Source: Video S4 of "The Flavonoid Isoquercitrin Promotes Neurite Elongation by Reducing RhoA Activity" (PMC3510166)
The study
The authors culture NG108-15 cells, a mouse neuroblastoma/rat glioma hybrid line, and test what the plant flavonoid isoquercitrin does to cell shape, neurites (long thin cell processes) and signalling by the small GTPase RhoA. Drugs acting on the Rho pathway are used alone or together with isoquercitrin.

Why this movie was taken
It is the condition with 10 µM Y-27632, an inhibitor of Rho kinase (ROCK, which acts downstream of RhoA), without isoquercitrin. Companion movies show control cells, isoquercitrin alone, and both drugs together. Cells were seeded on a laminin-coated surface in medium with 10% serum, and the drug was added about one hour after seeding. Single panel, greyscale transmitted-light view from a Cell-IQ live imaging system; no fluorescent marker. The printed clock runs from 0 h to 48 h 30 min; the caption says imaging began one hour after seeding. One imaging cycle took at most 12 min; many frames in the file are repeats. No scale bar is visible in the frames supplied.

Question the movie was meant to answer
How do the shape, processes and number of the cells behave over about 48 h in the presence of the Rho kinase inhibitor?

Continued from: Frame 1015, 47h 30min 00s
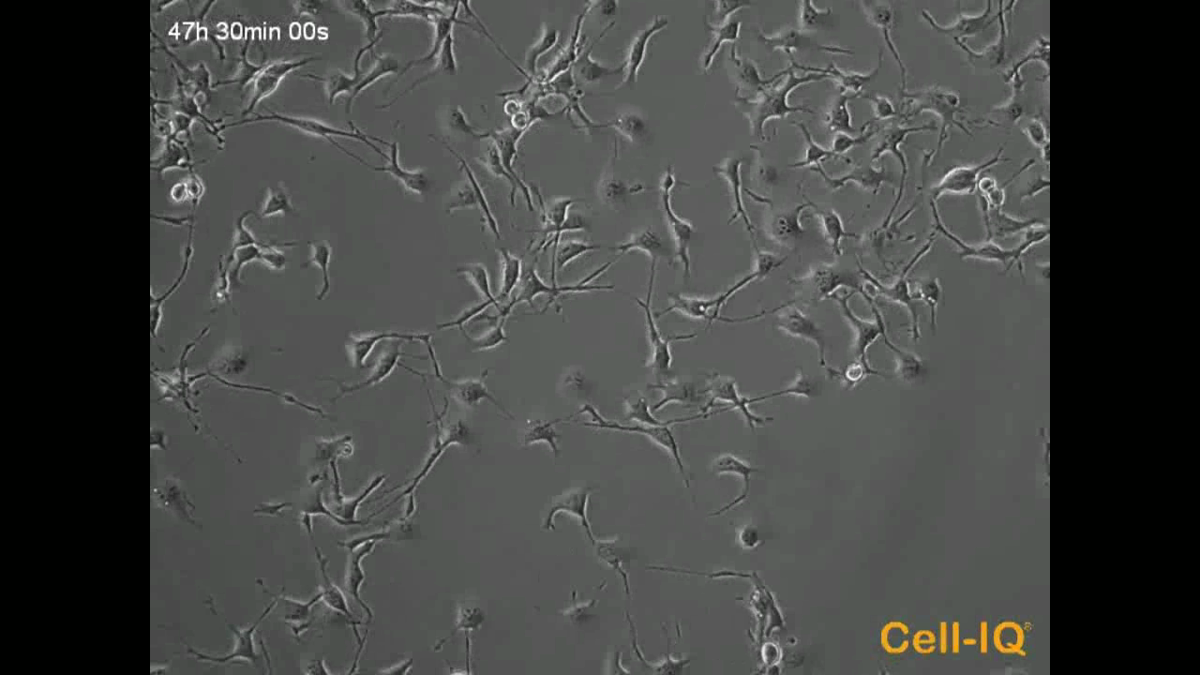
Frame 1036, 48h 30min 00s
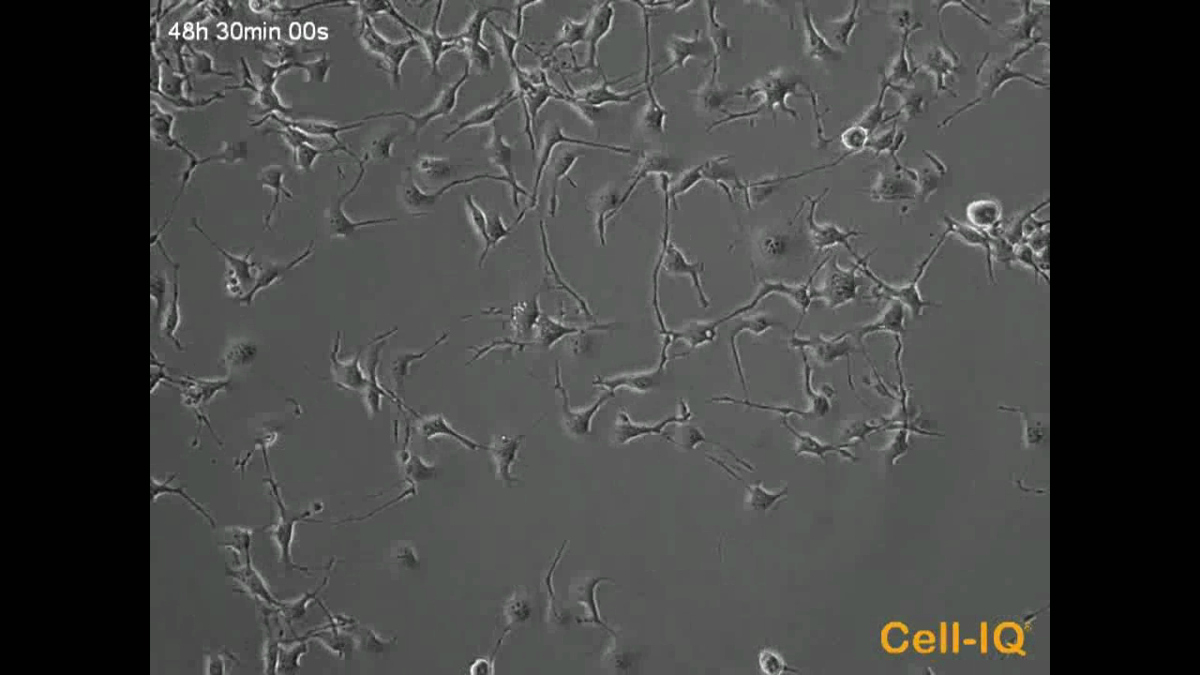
At the end of the recording, cells still enter and leave division in ROCK inhibitor. Beside a small doublet on the far side, a thick elongated cell becomes a large smooth sphere within 10 minutes, so mitotic-type rounding remains fast, probably through residual myosin activity and weakened adhesions. It stays round without an obvious furrow for 50 minutes, its outcome open. Another network cell rounds up between 48 h and 48 h 20 min, apparently holding a long process. The doublet at the opposite edge has flattened by 47 h 50 min.

Contacts also keep turning over: of two parallel processes converging on one cell, one lets go by 48 h 10 min and shortens into a free arm, while its neighbour persists.

Over 48 hours, sparse spreading cells have become a much more populated, loosely linked network. Division evidently contributes, as may migration, but only the control movie could show what ROCK inhibition changed.

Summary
NG108-15 cells set their shape by balancing actin-driven protrusion and laminin adhesion against myosin tension, which ROCK normally promotes. At 0 h they were sparse, either round or flattened into discs, without long processes. One cell was already horned at 10 min, and by 20 to 30 min many were angular or spindle-shaped, consistent with the drug lowering tension. Until about 50 min most arms were provisional, extending and withdrawing within 10 min. By 2 h 40 min some persisted and cells were bipolar or branched. From about 3 h cells crawled, often leaving long tails where rear adhesions released late, so processes came from both tip growth and body displacement. Divisions began at about 5 h and continued to the end, so some contractility probably survived the inhibitor. Cells rounded, furrowed, respread with new arms and in several cases visibly parted. Most took about an hour, but two large cells stayed round for about two hours near 31 h, and a few small spheres stayed round for several hours. By 48 h 30 min the field held a much denser, loosely linked network whose contacts were still turning over.

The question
In Y-27632, cells become angular within 20 to 30 min (0 h versus 20 and 30 min), carry long, often branched processes by 2 h 40 min, and keep remodelling them through 15 h 30 min and 48 h 30 min. Individual processes are often temporary, though some links last for hours. Cell number in view rises roughly fourfold, from about 25 to about 100, and spheres that become pairs and then spread cells (5 h 10 to 6 h 30 min, 9 h 50 to 11 h, 46 to 47 h 30 min) show that division contributes. The movie answers the descriptive question clearly for shape and processes, partly for number, because cells cross the field's edges and tracking is incomplete. Alone it cannot show what ROCK inhibition caused. In the companion control movie most cells are still round or disc-like at 40 to 50 min, which supports an early drug effect on shape; some long tails appear there by about 9 h, and that field also becomes crowded. Each condition is a single field.

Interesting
1. Some "neurites" are ground vacated by crawling cells: between 20 h 20 min and 21 h 40 min, and again between 25 h 40 min and 27 h 50 min, a body moved off while its strands' far ends stayed attached. Endpoint neurite lengths could therefore mix growth with failed tail release. Confident; test by tracking bodies and tips separately, with labelled microtubules and adhesions, against control.

2. Neighbouring cells round up together and divide within minutes to tens of minutes of each other, so clusters of three unequal spheres (46 h 50 min) come from two ordinary divisions, as at 38 h 40 to 39 h. They may be sisters still in step. Confident about the timing, moderate about kinship; test by tracking lineages with a labelled histone, with and without drug.

3. Some cells kept processes when they first rounded (9 h 50 min, 20 h 10 min), and lost them later or kept a thread. Retained processes could guide daughter respreading or polarity. Moderate confidence, because strands could belong to neighbours. Test with sparse membrane labelling and a mitotic marker, comparing daughter arm positions with and without drug.

